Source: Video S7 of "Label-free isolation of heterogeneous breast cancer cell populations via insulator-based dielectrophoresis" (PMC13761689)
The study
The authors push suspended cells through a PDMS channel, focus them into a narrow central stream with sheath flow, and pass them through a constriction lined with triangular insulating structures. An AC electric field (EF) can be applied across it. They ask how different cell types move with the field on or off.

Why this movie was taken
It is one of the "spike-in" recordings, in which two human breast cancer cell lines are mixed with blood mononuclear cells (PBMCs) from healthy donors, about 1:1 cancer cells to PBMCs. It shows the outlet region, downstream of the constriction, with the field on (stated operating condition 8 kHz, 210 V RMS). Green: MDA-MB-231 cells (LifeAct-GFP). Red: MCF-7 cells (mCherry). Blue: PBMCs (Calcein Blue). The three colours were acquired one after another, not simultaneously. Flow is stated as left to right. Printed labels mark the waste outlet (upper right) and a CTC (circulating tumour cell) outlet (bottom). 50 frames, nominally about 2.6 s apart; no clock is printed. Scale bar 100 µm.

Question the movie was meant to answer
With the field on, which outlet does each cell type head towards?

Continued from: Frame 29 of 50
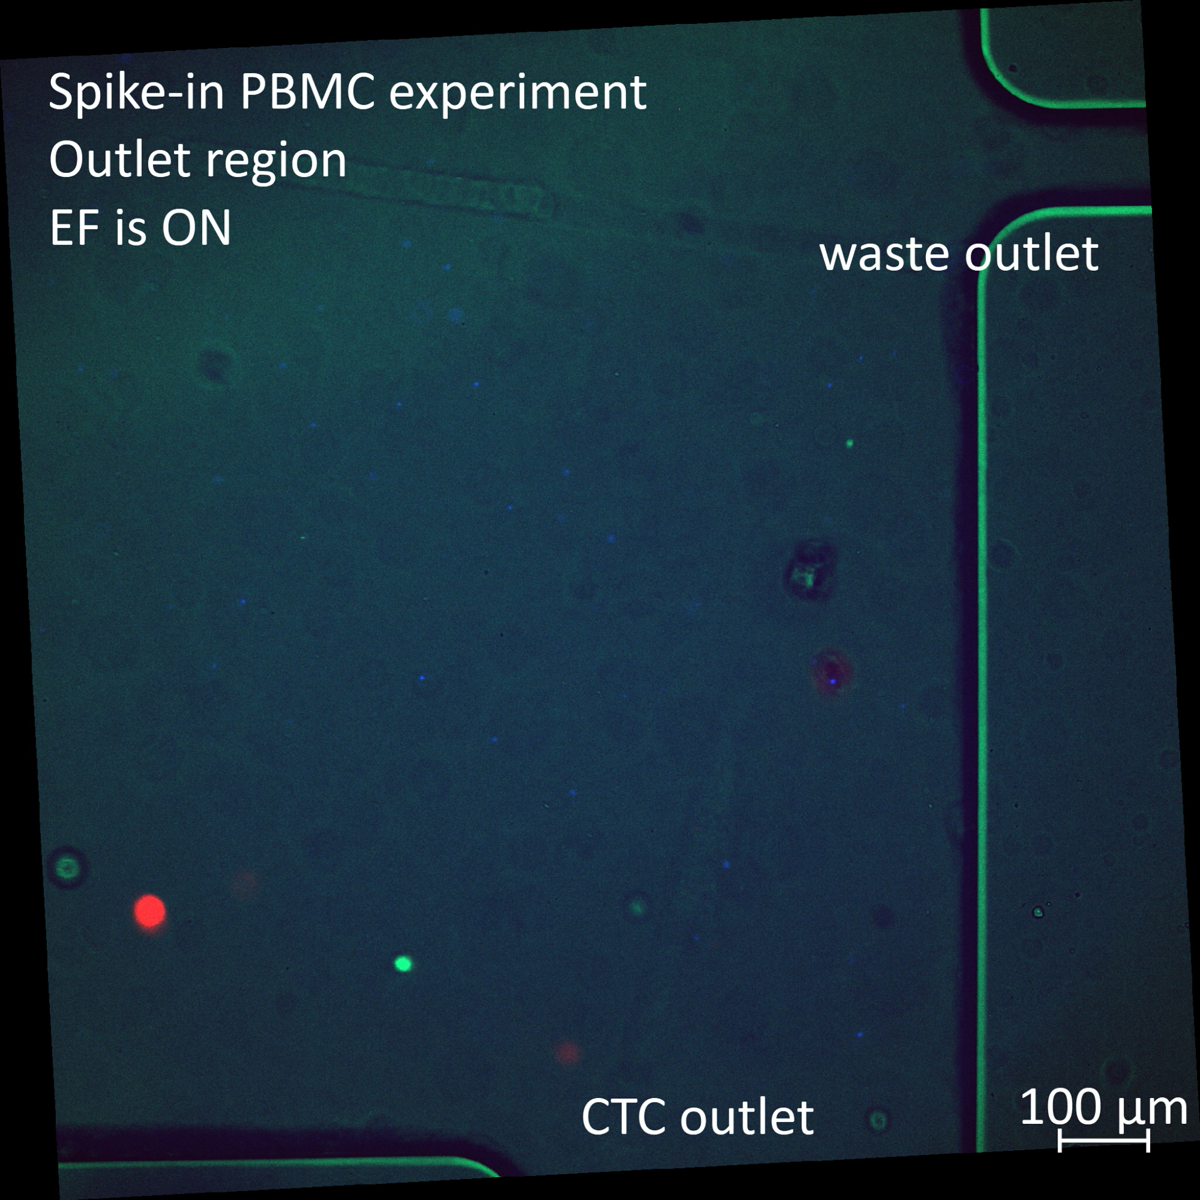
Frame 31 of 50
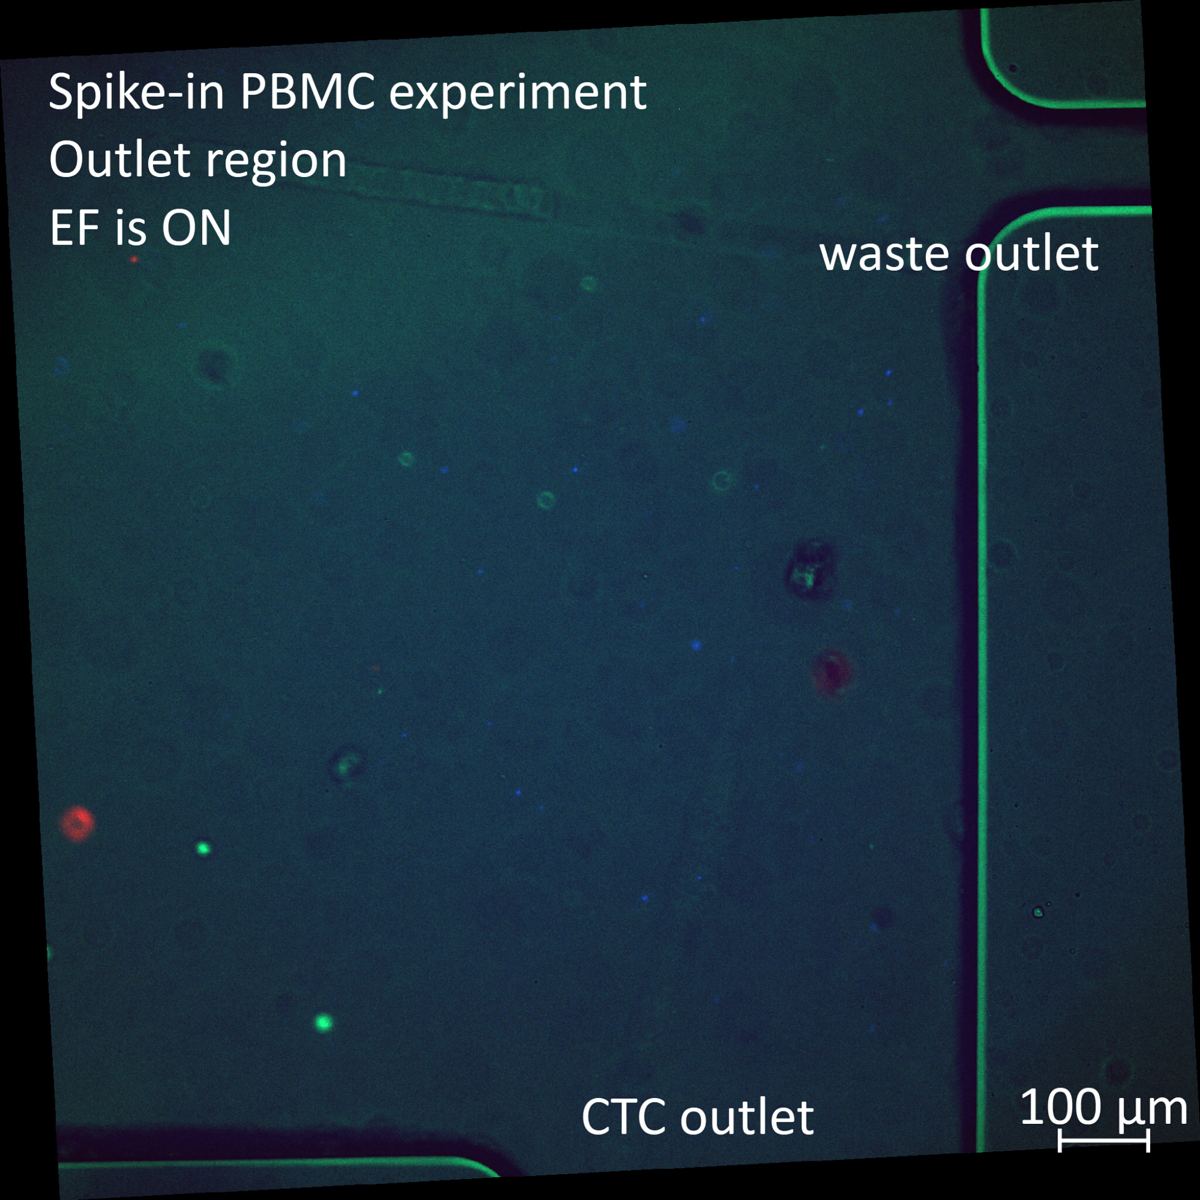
Flow has cleared the batch in the previous note and, after a brief interval with no clear mobile mCherry and only a haloed clump and two haloed singles, delivered another mixed group along the CTC side. A broad MCF-7 cell, about 35 µm wide, enters behind two LifeAct-GFP-filled cells, probably MDA-MB-231, about 15 and 19 µm wide. The MCF-7 cell's dim centre probably reflects defocus. A haloed pair of uncertain identity lies nearer mid-chamber, and a bright mCherry speck less than about 12 µm wide, probably an MCF-7 fragment, enters on the waste side.

Four faint, hollow GFP rings travel through the waste-side half. They could be weakly expressing cancer cells, but blurred Calcein Blue cells there, probably defocused PBMCs, are about as wide as the smaller rings. PBMCs outlined by refraction in the GFP exposure would leave their calcein elsewhere in its separate exposure. These rings are fainter and emptier than the split, filled GFP cells seen toward waste in frames 12 and 26, so they do not weaken the case that those were MDA-MB-231. Sharp Calcein Blue points again lie mainly mid-chamber or toward waste, though a few extend diagonally toward the CTC opening.

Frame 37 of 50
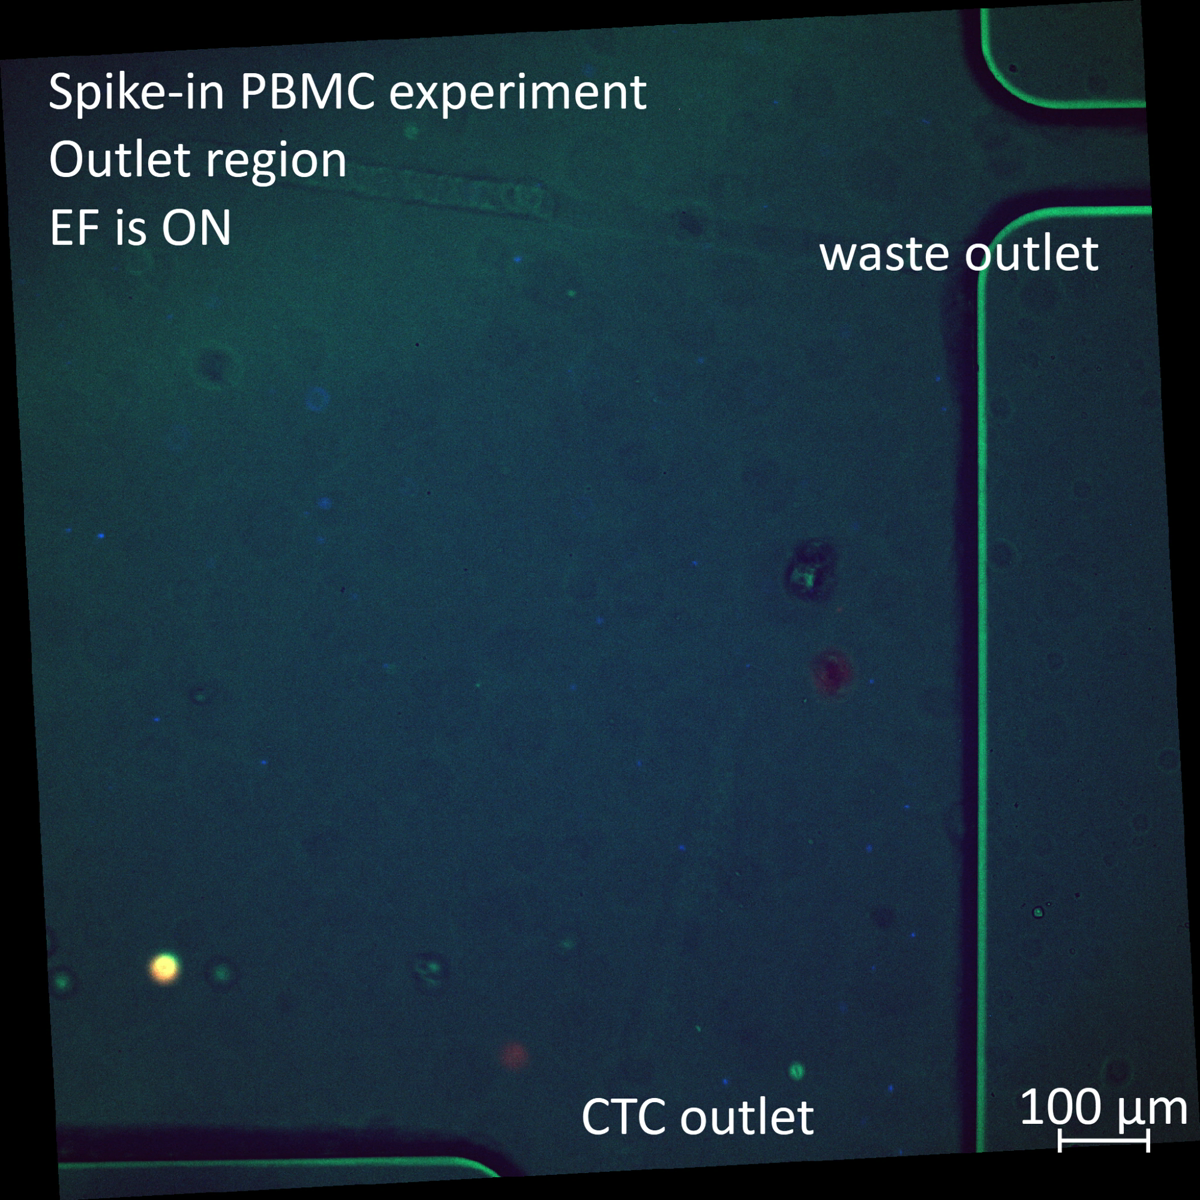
Flow has replaced the cells several times, from an almost empty chamber to mixed bursts of both lines, and the cancer cells have mostly stayed in the CTC-side band. One GFP cell crossed mid-chamber, and a faint mCherry signal appeared nearer there, so displacement remains variable. Now a GFP cell and a dim MCF-7 cell lie near the CTC mouth.

The new arrival, about 30 µm wide, is bright for both LifeAct-GFP and mCherry, with no Calcein Blue signal of its own. Bleed-through is unlikely, because earlier saturated MCF-7 cells showed little GFP. The two signals match in size and centre to within about 5 µm, whereas other bright MCF-7 cells leave no outline in the GFP exposure at their own position. The object was therefore either nearly still between exposures, perhaps brushing the channel floor, or is two cells that passed one spot in turn. A single such object could be a stacked mixed pair or an autofluorescent dying cell; fusion is possible but unsupported.

Sharp Calcein Blue points are scattered from waste to the CTC mouth, where two now lie, so some probable PBMCs still approach that exit.

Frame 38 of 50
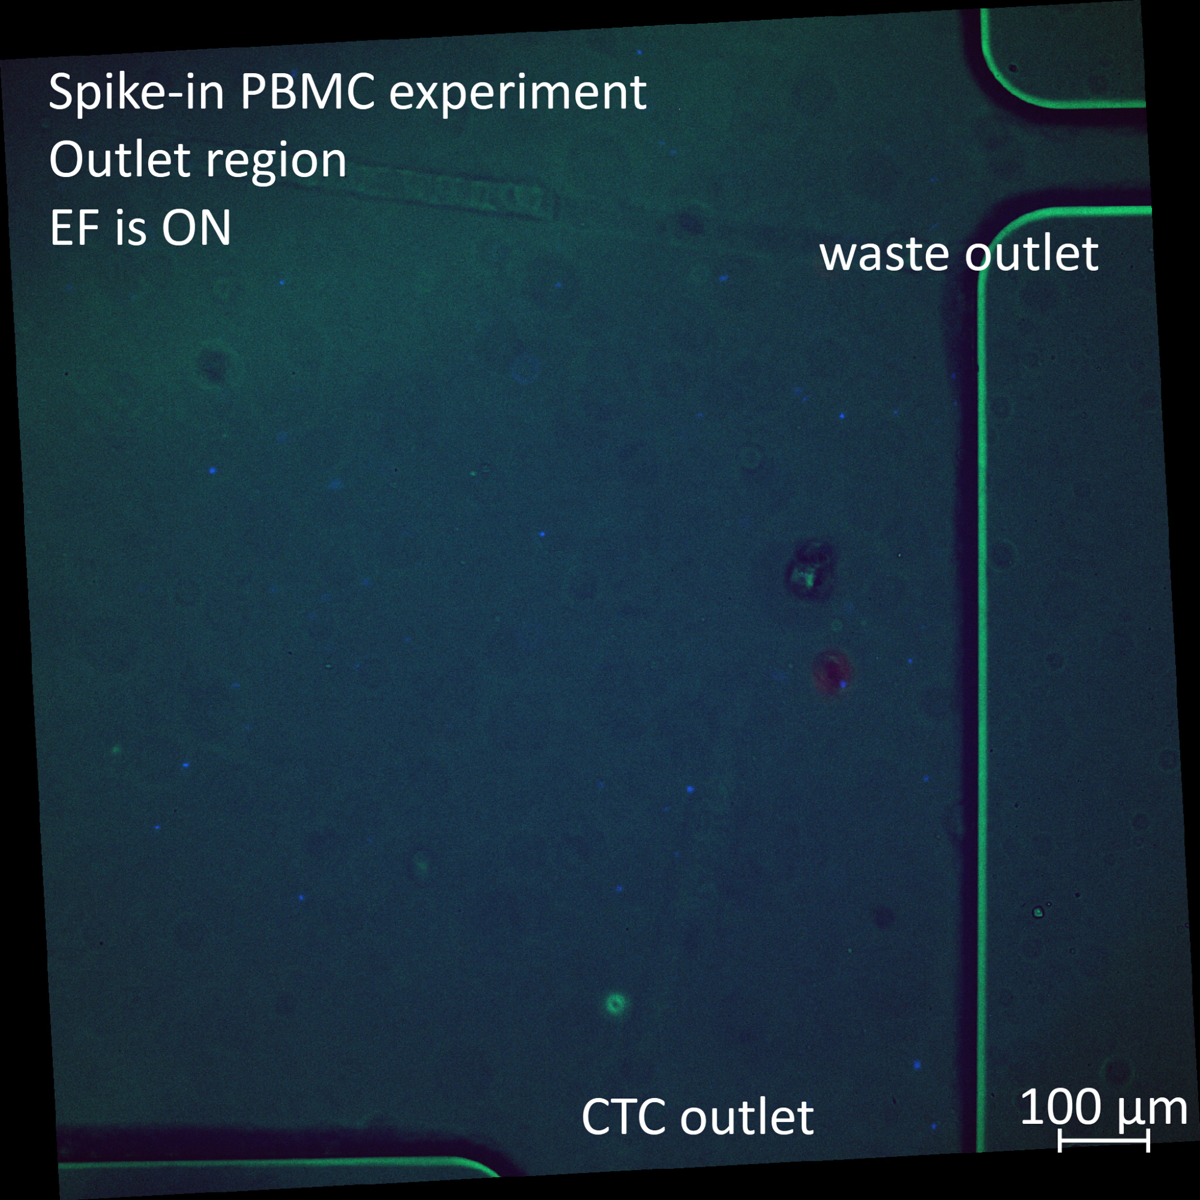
Flow has cleared the burst and left one of the sparse intervals between batches, with no mobile MCF-7 cell in view. The stuck mCherry object still shines, so the reporter is still being detected. No object is now bright for both reporters, so the identity of the doubly bright cell stays open. One ring-like LifeAct-GFP cell, probably MDA-MB-231, nears the CTC mouth, with a fainter GFP cell behind it and a small one upstream, nearer mid-chamber.

Calcein Blue points now outnumber cancer cells. They run from the waste side to two along the far edge of the CTC outlet, so probable PBMCs still reach that exit when few cancer cells accompany them, and need not be dragged there by them. One overlaps the stuck mCherry object, probably just passing over or catching on it.

Correction: the rearmost GFP cell in frame 37 must have travelled over 0.5 mm, whether it left or became this one, so my roughly 0.4 mm matches in frames 23 and 29 are doubtful.

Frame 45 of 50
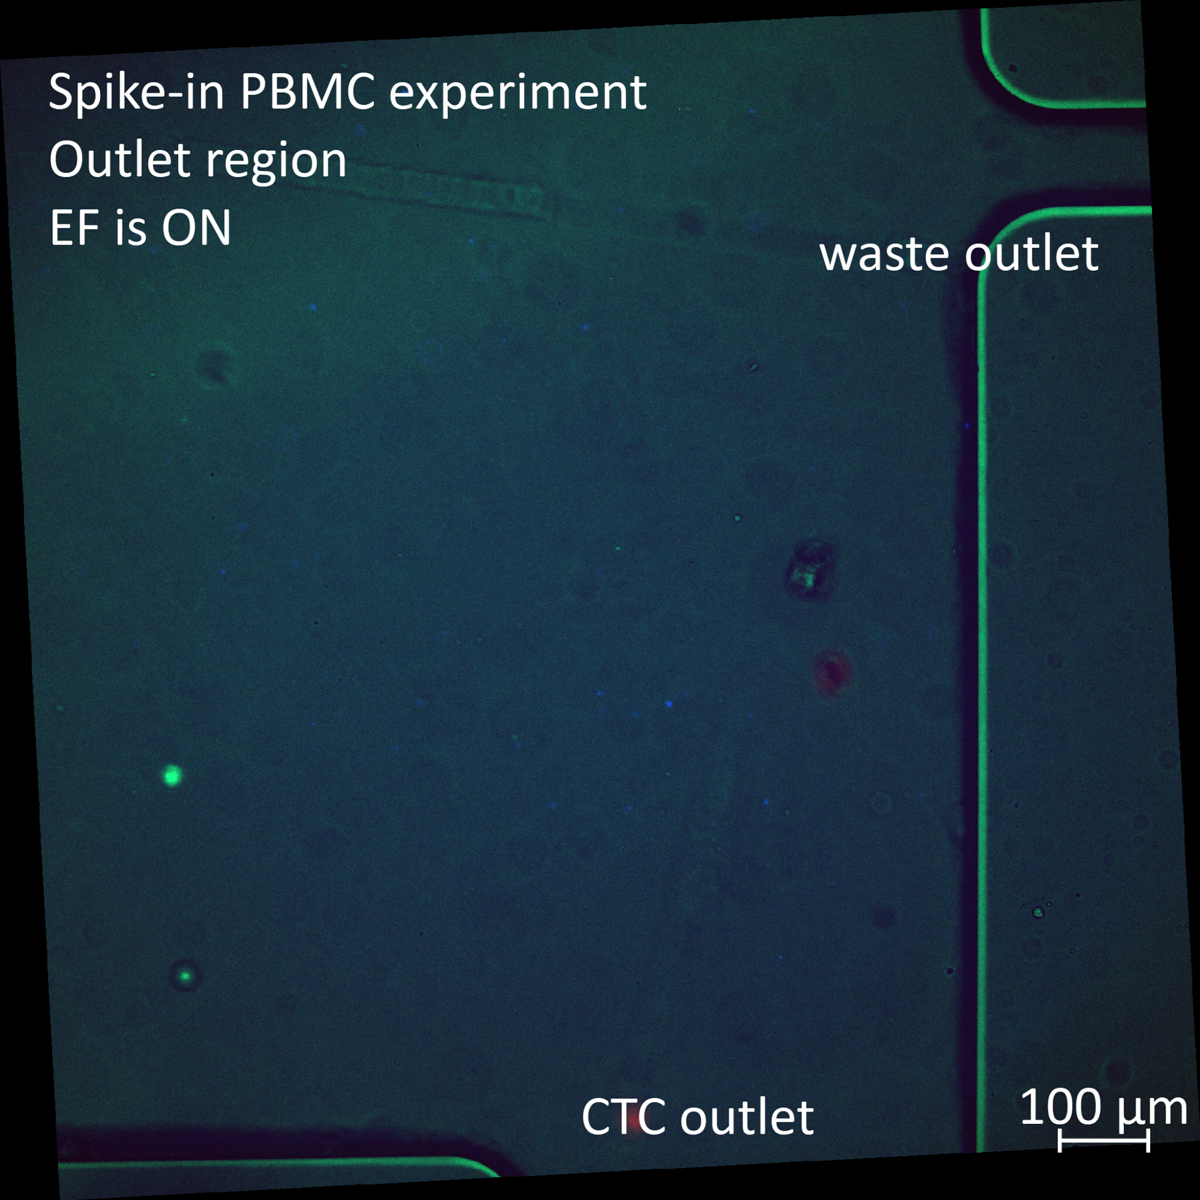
Flow has carried several cancer-cell batches through since the lull, and both lines reached the CTC outlet. An MCF-7 cell first appeared in its throat, then a filled LifeAct-GFP cell, almost certainly MDA-MB-231, at its mouth. That is firmer evidence for this line than the ambiguous haloed cells, though neither path was followed. A three-lobed MCF-7 group, probably held by residual junctions, entered next; the dim mCherry signal now at the mouth need not be part of it.

Displacement still varies within the MDA-MB-231 line. Two similar filled cells entered about 250 µm apart across the stream, and now a filled cell travels about 220 µm waste-side of a smaller haloed one. Membrane capacitance or channel depth could contribute besides size; imperfect focusing alone is unlikely, because cancer cells keep to a band about 80 µm wide in the companion field-off recording.

The few Calcein Blue points lie mainly mid-chamber or toward waste, with none clear at the CTC mouth.

Tiny mCherry specks, probably fragments, crossed mid-chamber. They are sharp and bright, unlike the faint, 20 µm-wide signal near waste just before frame 6, so that one remains a possible misdirected MCF-7 cell seen out of focus.

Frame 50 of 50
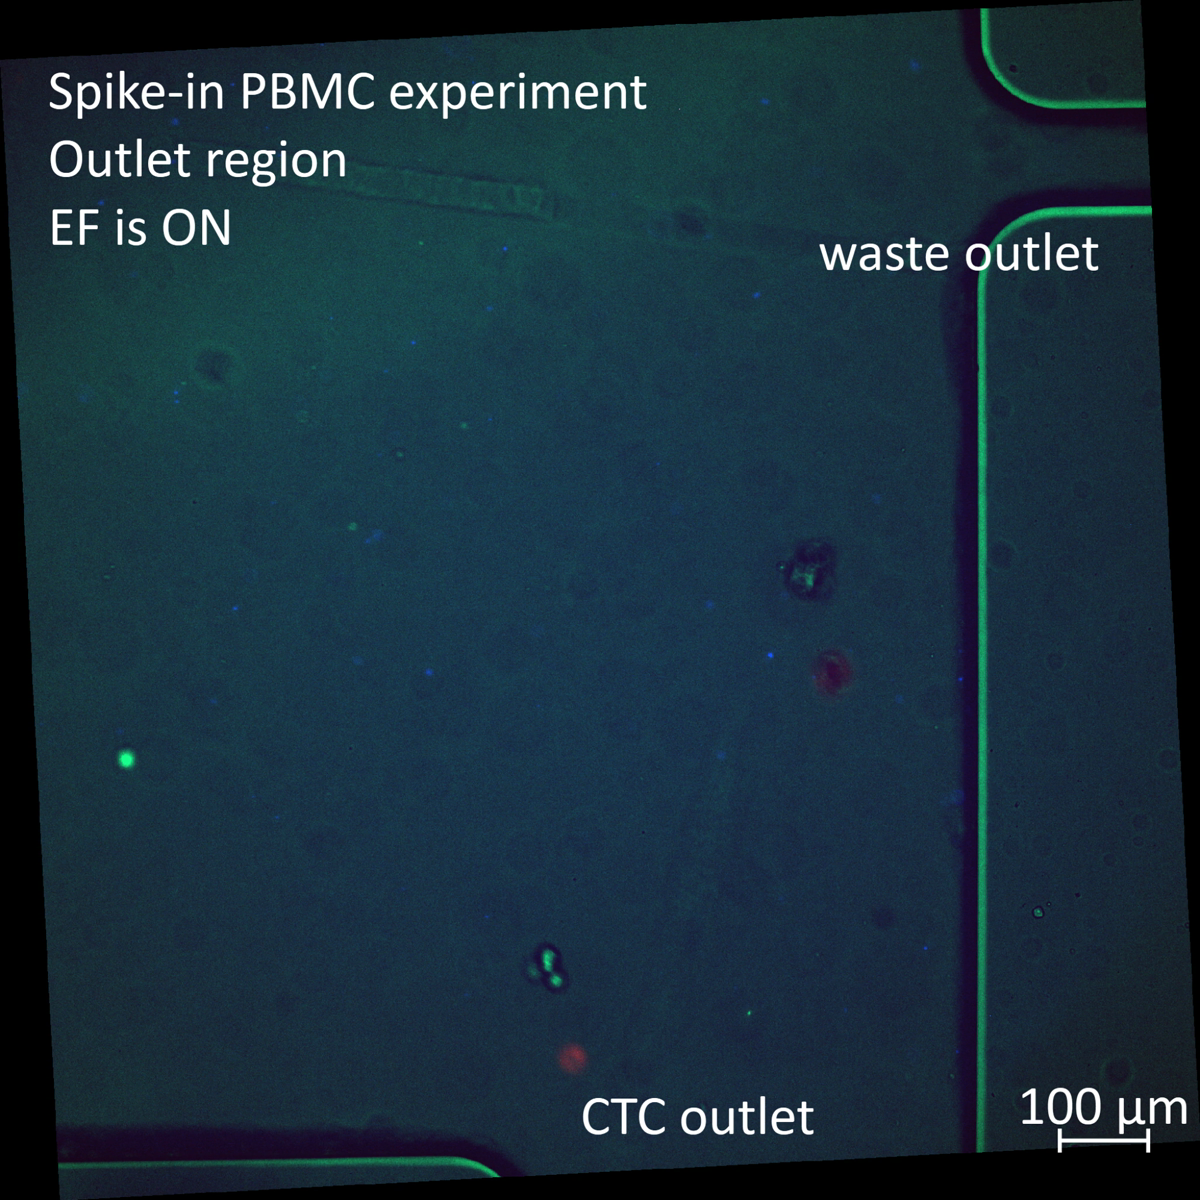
Flow has carried several more batches toward the CTC outlet, and the last frame repeats the same pattern. A row of haloed cells and a filled LifeAct-GFP cell came first. Next, a saturated MCF-7 cell neared the mouth while a haloed GFP object and a faint mCherry signal lay in the throat; then the chamber nearly emptied. Now a dim MCF-7 cell lies near the mouth behind a three-lobed haloed clump about 50 µm long. Their shapes differ, so they are probably separate objects. A filled, probable MDA-MB-231 cell about 20 µm wide enters nearer mid-chamber, close to the streamline of its counterpart in frame 45, so displacement still varies.

Calcein Blue points lie mainly mid-chamber or toward waste, with a few nearing the CTC side.

Overall, both cancer lines head mainly for the CTC outlet, and PBMCs are biased toward waste but incompletely separated. No cancer cell was caught inside the waste outlet, although the split GFP cells in frames 12 and 26 were placed to go there. In the companion field-off recording both lines instead run in one narrow stream into waste, so the field, rather than sheath flow, moves them, by about half a millimetre at this point.

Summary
Suspended cells drift with the fluid from the constriction to the fork. In the upstream field, each cell's size and its folded, insulating membrane should set the dielectrophoretic force and thus its streamline; cancer lines generally exceed blood cells in both size and folding (PMC3980488). Between successive frames, nominally 2.6 s apart, flow replaced nearly all mobile cells, so the movie gives snapshots rather than tracks.

Cancer cells arrived unevenly, with near-empty moments such as around 8, 39 and 96 s, but no more unevenly than random arrival predicts, so no trapping and release need be assumed. From the start, LifeAct-GFP cells, probably MDA-MB-231, lay mostly on the CTC side, and mCherry-positive MCF-7 cells soon used the same band. MCF-7 cells stood in the CTC throat at about 26 and 70 s; a filled GFP cell reached its mouth at about 109 s. Some GFP cells travelled nearer mid-chamber, at about 21, 52 and 127 s, and two split GFP cells lay well toward waste at about 29 and 65 s. Calcein Blue points, probably PBMCs with some debris, stayed mainly mid-chamber or toward waste, most clearly at 21, 47 and 55 s, but some approached the CTC outlet, as at 49 and 73 s.

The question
With the field on, MCF-7 cells head mainly for the CTC outlet (frames 8, 11, 18, 28), entering this chamber in a band about 160 µm wide. MDA-MB-231 cells mostly do too (frames 21, 22, 43), but over about 350 µm (frames 9, 45, 50). PBMCs are biased toward waste (frames 9, 19, 22) but incompletely separated: some lie near the CTC mouth (frames 20, 21, 37) or trail toward it (frame 29). Elongated Calcein Blue points show why: streamlines in the waste-side half tilt into waste, while those beyond mid-chamber turn into the CTC outlet.

The companion field-off recording credits the field. There both cancer lines enter in one band about 80 µm wide and bend into waste; with the field on they lie about 0.5 mm closer to the CTC side. PBMCs are widely spread either way and shift less. The leak of cancer cells looks small: no cancer cell was caught inside the waste outlet, but the split GFP cells in frames 12 and 26, probably MDA-MB-231, were on or waste-side of the field-off stream that leads there. Fainter GFP rings toward waste remain unidentified. No cell was followed through an exit.

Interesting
1. MDA-MB-231 cells vary in position: two similar filled cells entered about 250 µm apart in frame 41. The narrow field-off band makes imperfect focusing an unlikely cause, so the spread probably arises in the field, through membrane folding and capacitance, size, or depth in the channel. Confidence is high for the spread, moderate that the field produces it, low for which property. Test: track cells at high speed with field on and off, and measure single-cell capacitance by electrorotation.

2. Some MCF-7 cells travel as lobed groups (frames 18, 44), in the same band as single cells. Residual E-cadherin junctions could hold them, so the device might also collect clusters. Grouping is fairly likely; junctions are a guess. Test: stain E-cadherin, or chelate calcium at matched conductivity, and compare positions.

3. One object was bright for both reporters (frame 37), its two signals equal in size and centred within about 5 µm, although other MCF-7 cells visibly shift between exposures. It could be a slow or briefly stuck mixed-line doublet or autofluorescent dying cell, or separate cells coinciding between exposures; fusion is unsupported. Confidence is low. Test: image both reporters simultaneously with a death dye, and examine the input mixture.

